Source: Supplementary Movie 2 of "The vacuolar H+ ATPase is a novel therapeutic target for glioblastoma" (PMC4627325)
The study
The authors examine the V-ATPase proton pump, especially its subunit G1 (gene ATP6V1G1), in human gliomas and in cells cultured from glioblastoma (GBM) patients, using knockdown by siRNA or esiRNA and a pump inhibitor.

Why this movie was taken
It belongs to a set of three movies comparing cultures under different transfection conditions. Primary patient-derived GBM cells, at the second or third passage as monolayers in stem cell permissive medium in 48-well plates, were left untreated, or transfected with a control or an ATP6V1G1-directed siRNA (esiRNA is also mentioned for this experiment). Which condition this file shows is not known. Single panel, transmitted light in greyscale, with no fluorescent marker. Images were taken every 2 h over a stated 72 h; this file has 33 frames, about 64 h if none was skipped. No clock or scale bar is visible.

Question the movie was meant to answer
How do the cells behave and arrange themselves over about three days in this condition, and do they form neurospheres?

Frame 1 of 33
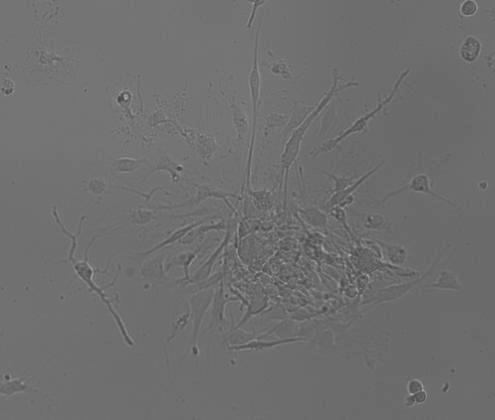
The glioblastoma cells here are living as an attached colony: a crowded, overlapping core surrounded by a corona of bipolar and branched cells, many aligned radially with long processes pointing outward. That layout suggests cells migrating out from a cluster that settled on the plastic, though one frame cannot exclude cells gathering inward. A few isolated cells carry long, branched processes, while other cells are thinly spread. This mixture fits the heterogeneity of patient-derived cultures, but shape alone cannot identify stem-like cells.

Attachment depends on integrin adhesions and actin-driven protrusion. In stem cell permissive medium, glioma cells with self-renewing capacity can instead favour cell-cell adhesion, round up together and grow as floating neurospheres. The core is dense but has no smooth, rounded boundary, so it is not yet a compact sphere. The few round cells outside may be dividing, loosely attached or dying, and the granular, ragged remnants nearby are probably degenerating cells.

The V-ATPase pumps protons into endosomes and lysosomes, supporting degradation, receptor recycling and nutrient signalling. Subunit G1 belongs to its peripheral stalk, so its loss could impair growth or sphere formation. Because this file's treatment is unknown, the test is whether the core compacts, disperses or dies.

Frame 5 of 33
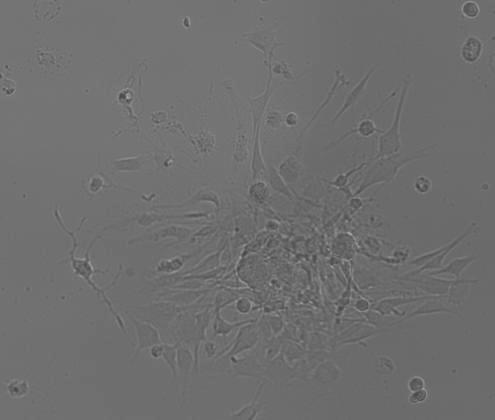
The glioblastoma colony is spreading rather than rounding up: over about 8 h cells have moved outward, so below the core a fringe of broad, thin cells now covers plastic that was nearly bare, and spindle-shaped cells reach farther out on the flank beside the core. This makes the inward-gathering alternative from the first note less likely. Outward crawling probably combines Rac-driven protrusion, new integrin adhesions and actomyosin pulling up the rear; contact between neighbours may bias cells toward free space. Division could add cells, but 2 h sampling shows no clear case.

Not every cell joins in. The isolated branched cell barely moves, and the paired round cells outside stay round and in place, so they are probably not in ordinary mitosis. Within the core, a smooth rounded body appeared by the second frame and has persisted, too long for normal mitotic rounding; it may be a small compacting cluster or one large rounded cell. The colony as a whole is not a neurosphere.

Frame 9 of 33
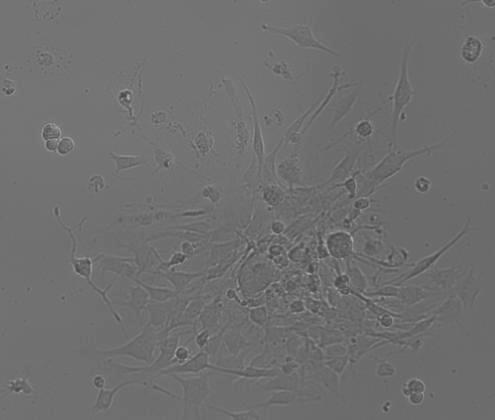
The glioblastoma colony keeps dispersing: over another 8 h or so, broad, thin cells have carried the lower fringe farther onto open plastic, while the once-matted core loosens into separate rounded bodies with flat cells between them. At the upper edge, a cell joined end to end with a long spindle cell let go within about 4 h, then turned and spread alone. Such release probably needs weak cell-cell adhesion plus traction at the leading edge, in keeping with glioma invasiveness.

One structure does the opposite. The smooth body in the core has gained a sharper, rounder outline, as cortical tension or tight cell-cell adhesion would produce; it could be a sphere forming or one swollen cell. A pale oval beside it is also more clearly bounded, perhaps a giant flat cell or a fluid space.

The three-cell cluster left of the colony appeared between consecutive frames, so it probably drifted in. Near it, a process-bearing cell became a granular round remnant, probably degenerating.

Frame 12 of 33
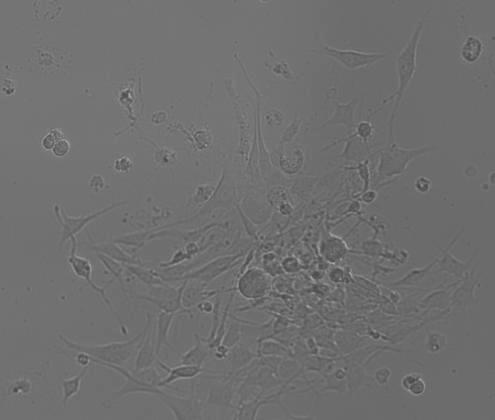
A second body in the glioblastoma colony is rounding up while cells around it keep dispersing. The pale oval contracted over about 6 h into a smaller, darker, smooth-edged sphere, with most of the change complete by the third sample. This weakens my earlier fluid-space idea. Actomyosin tension, with loss of substrate adhesion, could pull one giant cell into this shape; cadherin-type adhesion could do the same to a tight cluster. No internal cell borders are resolved, so neither sphere can be called a neurosphere. The first sphere has not grown, and its upper edge is now drawn toward neighbouring processes, suggesting it is still tethered.

Migration remains the main behaviour: the freed cell beyond the upper edge crawled steadily onward, and another spread cell now touches the nearly stationary branched cell. Left of the colony, a flat polygonal cell became round and knobbly within one 2 h interval, probably blebbing and dying, though early mitotic rounding cannot yet be excluded.

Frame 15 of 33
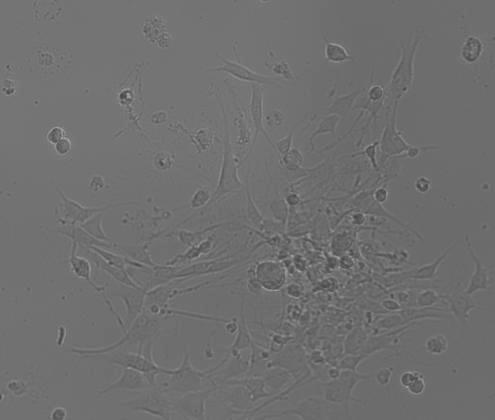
The colony keeps dispersing, and neither sphere is growing into a neurosphere. The second sphere was linked by a dark, spindle-shaped cell to the lower cells until the last 2 h interval. With that link gone, the sphere sits closer to the core, at the same diameter, and carries small bumps on its outer side. Losing an outward pull while cortical actomyosin and core-side contacts keep pulling could explain the shift; the bumps may be blebs or small neighbours. In the first of these samples an internal line crossed the sphere, a possible cell border or membrane fold. The first sphere lost its crisp outline over the last two intervals while stationary round cells nearby stayed sharp, so it is probably loosening or blebbing.

Along the upper edge, spindle cells crawled onto open plastic, while on the left, cells closed in around the branched cell. The freed migrating cell abruptly became compact, through retraction or early mitotic rounding. The knobbly cell vanished within 2 h, which favours detachment, probably after death, over division. One cell also left the three-cell cluster, consistent with weak attachment.

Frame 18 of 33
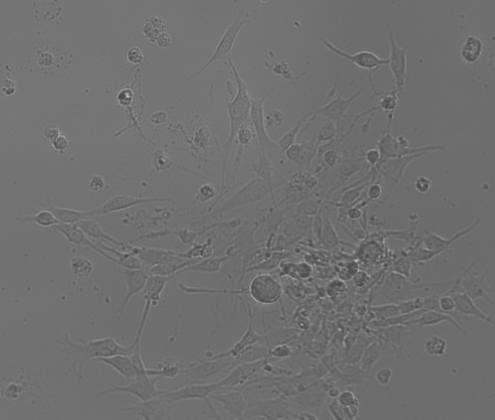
The second sphere has pulled free of the core. It kept its place for the first 2 h, gained a crisper edge while still joined to core cells by short strands, and by the last sample sat apart as a smooth ball at much the same size. A long, straight process now anchors it on its outer side. Losing the core contacts under that pull could explain the shift. If the process is its own, one giant cell becomes likelier than a cluster, but a neighbour's process is possible. The first sphere has become granular and ragged, supporting loosening or degeneration.

Along the upper edge, spindle cells crawl farther outward. The compact migrating cell respread as one cell within 2 h, then became bipolar beside a neighbour, so transient retraction fits better than my mitotic alternative. On the left, the isolated branched cell, which had held its place since the start while others closed in around it, lost its long processes and became a granular round body within 2 h, probably dying. Its fate shows that staying anchored and branched did not mean staying healthy. Migration and attrition continue, without neurosphere growth.

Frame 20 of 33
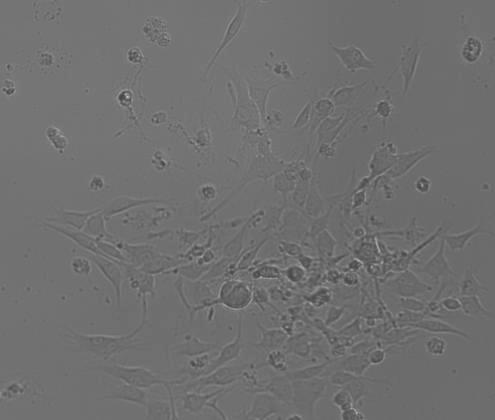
The second sphere is being hauled outward along its process. Over two samples it moved about one diameter away from its earlier place at the core while the far end of the process held at first, so the link shortened, and by the last sample it is a short, bent stalk. This supports the earlier pulling idea: actomyosin contraction between an anchored tip and a weakly attached body would do it, whether the process belongs to the sphere or a neighbour. Curved internal lines again cross the sphere, more clearly than the single line seen soon after it formed, so the missing-borders argument no longer holds; they could be cell boundaries, membrane folds or an overlying cell. It has not grown.

The surrounding cells keep separating. At the top, a spindle cell lost its strand to the cells behind within the last 2 h and elongated outward. Nearby, the bipolar cell first withdrew its long process, then flattened apart from its neighbour, a typical crawl-and-respread cycle. More flat, separate cells are visible in the core, so dispersal still outweighs compaction.

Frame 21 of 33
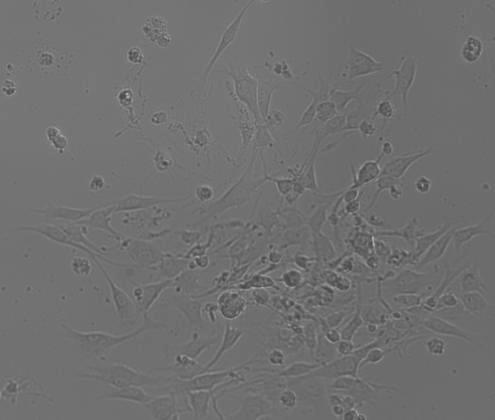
The second sphere has broken its tether and changed state. Over this interval its stalk disappeared, its diameter fell by about a tenth, and its smooth rim gave way to a knobbly, granular surface. Shrinkage with blebbing in one stressed or dying giant cell would explain this: caspase-driven actomyosin contraction pushes out membrane while the cell loses water. A tight cluster whose cells now bulge individually would look similar, and blebbing alone does not prove death. The curved lines noted earlier can no longer be picked out, but the whole surface has changed, so this does not decide between folds, an overlying cell and cell borders.

Around it the cells keep migrating: on the left, spindle cells extend their leading processes farther out. At the upper right of the core, a ragged group has resolved into a smooth-edged oval cell and small round neighbours. Two adjoining round cells appeared below the core and could be daughters, but no division was seen. The field as a whole changed no more than in neighbouring intervals, so the sphere's abrupt change belongs to the sphere rather than to a gap in sampling.

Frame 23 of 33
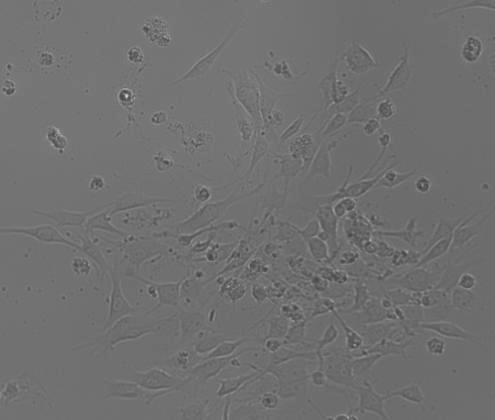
The second sphere has lost its smooth rim but has not scattered. Within the first 2 h it shrank again, to about four fifths of its tethered diameter, and became a heap of granular bumps; by the second sample the same rounded mass had moved most of a diameter back along the core's left edge without losing size. Loss of cortical tension with extensive blebbing would give this look, whether in a dying giant cell or a loosening cluster. The mass staying together argues against full fragmentation, and no cells visibly crawl out of it, so simple respreading also fits poorly. The first sphere is still present as a similar granular heap, shifted along the core's upper right edge. Other granular clumps sit in the core among flat cells, and granular round bodies now stand in the upper fringe.

Survivors keep reshaping. The oval cell at the core's upper right stretched into a spindle. The spindle cell at the top forked at its core-side end, then moved that way and to the left, suggesting its Rac-driven front switched ends. The once-migrating cell near the upper edge rounded up smoothly and respread within about 4 h; mitosis is possible, but no second daughter is clear. Below the core, a teardrop cell tethered by a long process stands near where the round pair was, so their kinship remains unresolved.

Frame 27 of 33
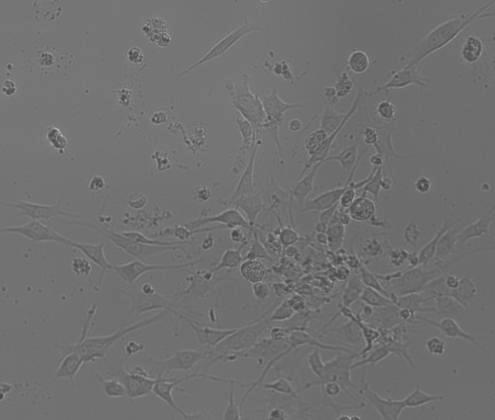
Both spheres have rounded up again while the surrounding glioblastoma cells keep crawling. The granular heap at the core's left edge, which is the second sphere, regained a crisp rim over about 4 h at an unchanged diameter, then softened slightly. At the core's upper right the first sphere's heap drew in, and in one interval became a smooth sphere that has persisted; the second sphere turned fully crisp in that same interval. My fragmentation reading was therefore too strong. Recovered cortical actomyosin tension or renewed cell-cell adhesion could re-round living material, and in other cancer stem-like cells apoptotic blebs can fuse to rebuild a cell (PMC4979437); swelling of a dying cell into a smooth ball is equally possible here, since both interiors stay granular. Neither shows sustained growth, so neurosphere formation is unproven.

The cell in the upper fringe that had rounded and respread rounded up again, also in that interval, and has stayed round for three samples, long for normal mitosis; arrest or detachment is likelier. Farther left, a bright round cell collapsed into granules within 2 h, probably dying. A large spindle cell crawled in from outside, and its long process reached toward the upper fringe, so movement is not purely outward.

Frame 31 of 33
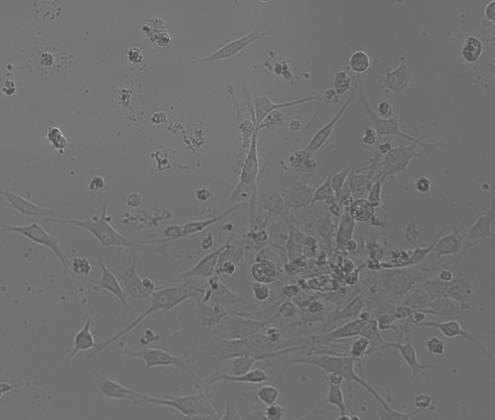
The glioblastoma core is thinning into granular clumps framed by flat cells, and neither compact body has become a growing neurosphere. The left-edge sphere tightened again for about 6 h, but by the last sample both spheres had softer, more granular rims at much the same size. The round cell in the upper fringe stayed crisp, so local loosening or blebbing is likelier than lost focus. That cell has now been round for about seven samples, too long for normal mitosis.

Attached cells still respread and migrate. A round cell in the core put out processes and flattened over about 6 h, as renewed integrin adhesion would allow. In the upper fringe a broad cell compacted, then slid toward the core as a spindle, leaving thin strands behind, probably retraction fibres. The large incoming spindle cell reversed and nearly left the field. Nearby, a knobbly body collapsed into a low granular heap, probably dying. Below the core, one cell rounded for a single sample; mitosis is possible, but no daughters can be assigned.

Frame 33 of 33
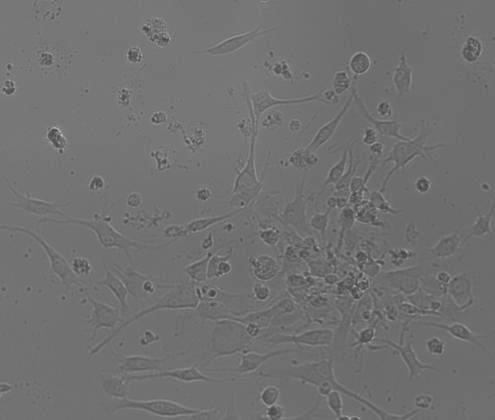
The glioblastoma colony ends as dispersed, adherent cells around a granular core, with no growing neurosphere in this field. The first sphere, at the core's upper right, stayed rounded though knobbly for the first 2 h, then became a ragged heap in the last interval. It had lost and regained its outline once before, so this is probably failing cortical tension or cohesion, and death is not certain. The second sphere, at the left edge, flattened on one side, then rounded again, paler and without clear growth.

Attached cells still move. The compact teardrop cell at far left flattened and shifted toward its neighbours within 2 h, as new integrin adhesions and Rac-driven protrusion would allow. A polygonal cell at the upper right spread several processes. Right of the core, a cell withdrew its long process and left a granular clump behind. Below the core, a spindle cell crawled left.

The upper-fringe round cell persists, further against normal mitosis. Lasting motility does not point to one treatment: in glioma stem cells high G1 goes with viability and invasiveness, which pump inhibition lowers (PMC11740391), whereas in breast cancer cells extra G1 slowed migration (PMC7907067). This movie cannot identify its treatment or implicate G1.

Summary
These patient-derived glioblastoma cells balance integrin-based attachment and crawling against cell-cell adhesion and cortical tension, which round cells or clusters up. Here attachment and migration prevailed. At 0 h the cells formed a dense, overlapping core with a radial corona. By 8–16 h broad, thin cells had spread onto bare plastic and the core was loosening; cell-covered area rose from about 36% of the field to about 52% by 40 h, then levelled off. A first smooth sphere stood in the core from 2 h, and around 16–22 h a second contracted beside it, probably through actomyosin tension. By 34 h the first was ragged; by 38 h the second was being drawn outward on a shortening process. At 40–44 h the second lost its tether, shrank by about a fifth and turned into a granular heap. Neither disappeared: both regained smooth outlines by 48 h, without growth, and the first was ragged again at 64 h. Throughout, attached cells crawled, retracted and respread while others became granular remnants, including the isolated branched cell at about 32 h. The movie ended with dispersed adherent cells around a granular core. No division could be confirmed.

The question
The movie partly answers the question. It clearly shows how the cells arrange themselves: they disperse from a crowded core (frame 1), through an expanding fringe (frames 5–12), to separate, attached, motile cells (frames 23–33). No growing neurosphere formed in this field. Two compact bodies persisted almost throughout, losing and regaining their outlines (ragged around frames 17–24, smooth again at frame 25), but neither grew. Whether either was multicellular remains unresolved. One field cannot exclude neurospheres elsewhere in the well or floating out of focus. In the two companion movies, whose conditions are also unstated, one colony drew into a compact granular clump while most surrounding cells stopped moving, and the other filled with rounded cells. This colony is thus the most persistently spread and motile of the three, but with no condition known, neither its dispersal nor its apparent deaths can be attributed to ATP6V1G1 loss, transfection or ordinary culture.

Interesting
First, both spheres broke up into granular heaps and then re-rounded in the same interval (frames 24–25), at little more than four fifths of the second sphere's earlier diameter. Recovery after blebbing, rebuilding from fused blebs as reported in other cancer stem-like cells (PMC4979437), and swelling of dying cells are all possible. I am fairly confident that they are the same two bodies, not of the cause. Nuclear and membrane dyes with a caspase-3/7 reporter would count their cells and time death; blebbistatin would test actomyosin's role.

Second, a migrating cell in the upper fringe rounded and respread (frames 22–23), then rounded again by 48 h and stayed round to 64 h (frames 25–33), too long for normal mitosis. Mitotic arrest, detachment or slow death could explain it. I am fairly sure of its persistence, unsure of the state. H2B-GFP with a viability dye, imaged every 5–10 min, would separate these.

Third, some cells reversed direction or retracted and respread, including the top spindle cell (frames 20–23) and the large incoming one (by frame 31). Front-rear polarity may be unstable, perhaps reset by contact. I am moderately sure. Tracking at short intervals with a Rac sensor, in sparse and dense cultures, would test this.

